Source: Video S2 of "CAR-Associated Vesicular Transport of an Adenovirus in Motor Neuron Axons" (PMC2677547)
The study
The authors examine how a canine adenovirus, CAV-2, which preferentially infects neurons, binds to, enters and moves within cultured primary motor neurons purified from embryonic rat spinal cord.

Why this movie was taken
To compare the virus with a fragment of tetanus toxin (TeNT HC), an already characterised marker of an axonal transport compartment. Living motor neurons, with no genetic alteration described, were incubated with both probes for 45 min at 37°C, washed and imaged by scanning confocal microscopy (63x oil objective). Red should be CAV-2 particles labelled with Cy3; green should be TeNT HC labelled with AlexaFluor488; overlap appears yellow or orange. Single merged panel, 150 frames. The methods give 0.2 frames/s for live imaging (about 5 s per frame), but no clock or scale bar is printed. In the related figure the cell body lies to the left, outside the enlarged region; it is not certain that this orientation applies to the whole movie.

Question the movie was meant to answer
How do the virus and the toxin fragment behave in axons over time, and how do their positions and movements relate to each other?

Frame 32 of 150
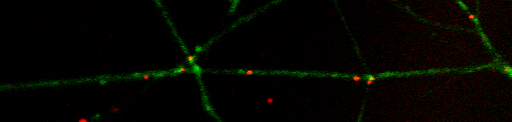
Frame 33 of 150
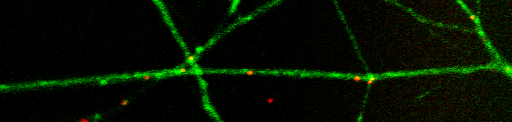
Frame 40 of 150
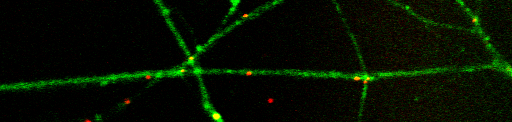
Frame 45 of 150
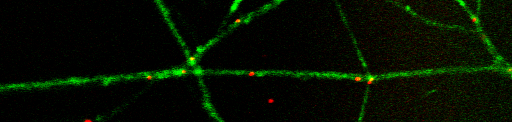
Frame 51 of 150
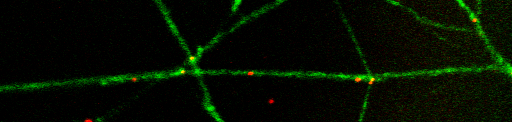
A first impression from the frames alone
Three viruses take the same route against the main-neurite traffic, suggesting separate tracks inside a bundle. Seen: two viruses (frames 32-40 and 40-51), then a much slower third (about 72-150), go from the fine lower-left process alongside the main neurite, past the left junction and onto the upper right branch. On the shared stretch they move opposite to every virus run followed along the main neurite. Close-ups show a faint strand joining the main neurite from lower left and another linking it to the upper junction. Inference: the thick left neurite is probably a fascicle, and the fine axon runs along it before leaving. Opposite movement here would then reflect axons with different orientation, not kinesin-driven export.

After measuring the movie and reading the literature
Viruses travel against traffic beside a nerve fibre
In one film, three virus particles, each carrying the toxin fragment that the authors say marks movement towards the cell body, went along a short stretch of nerve fibre against the main traffic; touching fibres that point opposite ways would explain this, but the images cannot separate any such fibres.

What cannot be tested comes first. Whether this stretch is one neurite or several touching ones needs resolved membranes, tracing to cell bodies or microtubule polarity, and this film offers none. The one available test, whether viruses going opposite ways keep to different sides, came out against separate tracks: positions overlap within about a quarter of a micrometre.

What is seen is solid, for three particles in one film. Five long virus runs cross the stretch left of the first junction leftward, the direction the paper calls retrograde, and a sixth, dim particle also leaves left. Three others come up a faint process at lower left, join the main neurite for a few micrometres against that traffic, leave through the gap to the upper junction and turn onto the upper-right branch. Two cover about 20 um at up to 0.8-1.2 um/s; the third stalls for over three minutes, while a leftward virus passes it.

The useful new fact is that all three carry the toxin fragment. In the nearly dark fine process, green at the virus exceeds the 95th percentile of the same spot in particle-free frames in 16 of 16 detections (one marginal), while isolated red debris shows almost no green. The authors state that carriers with both probes move exclusively towards the soma. Toxin-positive carriers here go both ways, so either the stretch holds axons pointing opposite ways, or the rule has exceptions. Side entry and exit, and a brighter, slightly wider shared stretch, favour touching axons; I put that at about 0.6.

Evidence against a simple bundle is real. A further virus comes down the upper-right branch with a toxin-positive companion, after earlier reversals, and later passes down the same gap. A slow particle on the main neurite jumps 2.7 um rightward. The fine process is too dim to account for the extra brightness of the shared stretch. Reversals are already in the paper (Fig 2) and in Video S1, so two-way transport in one neurite remains a serious rival.

The published Fig 3B uses four frames of this film under one 'retrograde' arrow, and its crop begins right of the junction. Uncertain neuron identity in mass cultures, and grooves that fix direction, are already in print, so this is a concrete case of a known ambiguity. It says nothing about how many of the published anterograde runs, if any, were misassigned.

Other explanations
1) One branched or connected neurite with genuine two-way transport (kinesin export or dynein reversals). For: the paper reports 13% anterograde CAV-2 carriers and direction changes; Video S1 reverses; here Q reverses and a main-neurite particle jumps 2.7 um right; lanes overlap. Against: TeNT HC on 3 of 3 counter-runners breaks the authors' rule; consistent side entry and exit. About 0.28.
2) Dendrites or mixed-polarity neurites. No marker in this film; cannot be excluded. About 0.08.
3) Particles on the cell surface or drifting. Against: directed motion along strands at 0.5-1.2 um/s with co-moving TeNT HC. About 0.02.
4) Artefact (drift, bleed-through, splice, mistaken identity). Drift is far smaller than the 16-20 um paths; debris shows no bleed-through; no duplicated frames. Linking across 5 s gaps is weakest for P2 at frames 41-43. About 0.02.

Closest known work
Nearest: PMC2677547 (source; opened): same film, same carriers, bidirectional virus transport. Left as new: three particular TeNT-positive counter-runs on one side route, which the paper does not describe and its Fig 3B crop leaves out.
PMC3531519 (opened, passages): says that in mass motor neuron cultures the type of neuron imaged and the uptake site are not always identifiable, and uses microfluidic chambers; reports reversals and anterograde toxin carriers. Same class of limitation, not this observation.
PMC2426917 (opened, passages): microgroove directionality defines retrograde and anterograde in time-lapse imaging of virus in axons. The standard remedy; the passages found describe no mixed bundle.
PMC5746200 (abstract only): oppositely oriented microtubules in dendrites bias transport; relevant to rival 2.
No paper on touching, oppositely oriented motor axons carrying CAV-2 was found (title and abstract searches only).

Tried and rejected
- Lateral lanes: offsets overlap; came out against separate tracks.
- Adding up green brightness to prove a bundle: the sum does not match.
- Space-time correlation of green for direction: leftward bias on the main neurite (4.7 against 1.6) and the opposite direction in the fine process, but dominated by a few big particles and undersampled at 5 s; not independent proof.
- Virus-free toxin carriers in the fine process as an independent direction test: only 3 isolated bright frames (44, 48, 72), no track, so nothing to conclude.
- Following the TeNT-positive particle after frame 139: it vanishes; the particle at 140-146 is much dimmer, so no link is claimed.
- Red into green bleed-through: excluded by isolated debris.

